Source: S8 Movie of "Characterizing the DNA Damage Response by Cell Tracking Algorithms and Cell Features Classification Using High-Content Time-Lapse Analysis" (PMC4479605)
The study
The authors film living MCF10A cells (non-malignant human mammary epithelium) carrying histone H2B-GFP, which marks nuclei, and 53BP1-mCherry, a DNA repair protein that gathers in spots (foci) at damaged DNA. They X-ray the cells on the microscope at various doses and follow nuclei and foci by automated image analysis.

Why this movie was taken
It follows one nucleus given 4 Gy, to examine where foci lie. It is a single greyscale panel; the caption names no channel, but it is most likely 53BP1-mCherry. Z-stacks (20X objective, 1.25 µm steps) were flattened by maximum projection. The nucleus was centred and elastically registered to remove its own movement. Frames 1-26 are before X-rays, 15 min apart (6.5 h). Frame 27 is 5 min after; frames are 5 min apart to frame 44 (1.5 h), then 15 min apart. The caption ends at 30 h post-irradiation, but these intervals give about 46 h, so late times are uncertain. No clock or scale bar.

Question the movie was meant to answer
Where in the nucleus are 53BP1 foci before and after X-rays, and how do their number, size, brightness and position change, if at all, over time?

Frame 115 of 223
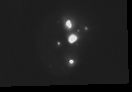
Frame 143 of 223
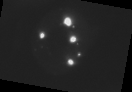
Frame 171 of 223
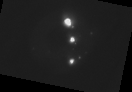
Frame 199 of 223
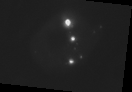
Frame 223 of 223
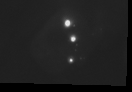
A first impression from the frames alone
One site seems to switch 53BP1 on and off repeatedly, roughly every 7 to 8 h. Seen: a focus is faint at 127, bright at 134-146, faint at 153 and gone at 159. It returns at 165-172, is near absent at 178-191, returns at 197-203, fades by 210-216, and is faint with a companion at 223. From 153 to about 210 its offset from the lower body is almost constant; before that it drifts. The notes treat each return as a separate event, with renewed signalling or a depth change as explanations. Together they look like about three pulses, centred near 140, 170 and 200. Inference: one lesion may be incompletely repaired and re-marked, or a checkpoint oscillation may gate 53BP1 binding there. p53 pulses after ionising radiation are established in other cells, but a link here is a guess. Three pulses cannot prove a rhythm.

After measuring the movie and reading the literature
One repair spot fades and returns, without rhythm
In one X-rayed human breast cell nucleus, one small spot of the repair protein 53BP1 rose five times at irregular intervals at nearly the same place, with one clear disappearance, one probable one and two partial fades in between.

What is missing comes first: depth could not be checked, the DNA at the site is unknown, and none of the four other movies opened gives a fair or convincing repeat. This is one site in one nucleus.

About a day after 4 Gy, when three large 53BP1 bodies remain, a small focus beside the lowest one fades and returns. I find this in every-frame crops and fits. It rises at frame 127, peaks near 135, is absent at 157-162, and is back at 164 within about half to one pixel of where it died. Further maxima come at 167, 186, 193 (minor), 202 and 219.

The first reader's rhythm does not survive. There are five rises, not three, at intervals of 32, 19, 16 and 17 frames, which at the stated spacing are 8 h and then about 4-5 h. Of four troughs, one is clearly empty, one (213-217) is probably empty, and two keep a residue.

Could it be leaving focus? The spot gets narrower as it dims, while a larger body that loses focus before irradiation widens as it dims. Other foci and the lower body do not vary with it. This disfavours defocus without excluding it.

Is it one site? The first focus drifts about 7 px before settling. Later returns shift by up to 1.6 px relative to the lower body, more than measurement scatter. A faint neighbour shifts the same way, which points to local nuclear deformation, but the vector between them also drifts by about 1.6 px. Chance births would hardly give four repeats. If only complete gaps count as returns, though, two repeats in a narrow preferred band have a simulated probability of 0.34. A larger body also dissolved on this flank at frames 98-112. Separate lesions sharing a preferred region is therefore a strong rival, at about 33%.

I infer repeated recruitment of 53BP1 to one small chromatin region at about 55%, perhaps a lesion not fully repaired. The cause is untested. A p53-like oscillator has no support: the behaviour is local and irregular.

The paper does not report it. Figure 8 collapses this movie in time, and the text speaks of preferred repair domains and of large foci 'recovered' after repair, which fits the rival as well. Passages read in five other live-imaging papers did not describe such returns. S7 has an ambiguous analogue. The finding is real as a light curve, and weak as evidence about repair until other nuclei are followed.

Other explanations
1. Different lesions or spontaneous foci arising in one preferred region ('repair domain'), about 33%. FOR: a much larger body occupied this flank until about 98 (offset about -8,+14), moved to about -13,+9 and dissolved by 112; companions appear at 130-133 and from 211 on; between-pulse steps exceed scatter; two or more chance repeats are not unlikely in a 700 px band (0.34). AGAINST: 0.5-0.8 px return after the clear gap; site and neighbour shift together.
2. Leaving the imaged depth or defocus, about 7%. FOR: only a maximum projection exists, so depth is untested. AGAINST: the focus narrows as it dims (sigma about 1.2-1.3 px bright, 0.7-0.9 px dim; Spearman 0.75), whereas a body in the same movie widens as it dims (sigma 2.5 to 6.1, amplitude 80 to 43, frames 25-28). That control body is larger, so it is an imperfect match. Neighbours do not follow.
3. Registration, bleaching or display artefact, about 3%. Bleaching cannot give returns; three bodies serve as landmarks.
4. A regular p53/ATM-like oscillator, about 2%. Intervals are irregular and other foci do not follow; no reporter was imaged.

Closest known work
Nearest: PMC4479605 (opened; the source), from the same movie: foci confined to preferred domains, large spontaneous foci recovered after repair. Left as new: one small late focus rising five times at nearly one place, with one clear and one probable complete loss.
PMC7555951 (opened, keyword passages): U2OS 53BP1-GFP, X-rays or alpha particles, stabilised nuclei, 20 min for 17 h, individual tracks; foci resolve or grow. No return in the passages read; it ends before the equivalent time.
PMC12461648 (opened, passages): 24 h imaging at 5 min in RPE1; foci vanish in mitosis and reappear as G1 bodies. Differs: return through mitosis; no mitosis is seen in this nucleus at the late frames.
PMC12268688 (opened, passages): small foci decline after IR while 53BP1 nuclear bodies persist; no site-level recurrence.
PMC5855741 (opened, passages): 75 min movies.
PMC6251881 (opened, passages): 53BP1 foci with a cell-cycle reporter after 4 Gy; no recurrence in passages read.
Ten searches found no title or abstract on re-marking of one site; they cover openly licensed titles and abstracts only, so absence is weak.

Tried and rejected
Periodicity: rejected (peaks 135, 167, 186, 193 minor, 202, 219). Defocus: disfavoured by width versus brightness with an imperfect in-movie control, not excluded. Global illumination or focus changes: rejected by weak correlations with other sites. Duplicate frames: none. Strict constant offset from the lower body: rejected. Chance: rejected for four repeats, not rejected for two repeats inside a narrow band. Link to the large body dissolving at 98-112: possible region-level precursor, about 5 px from the frame-127 focus, not asserted. Other possible recurrent places in S8, (32,69) at 132-137 and 179-197 and (44,77): close to large bodies, not secure; if real they would make recurrence less special to this site.

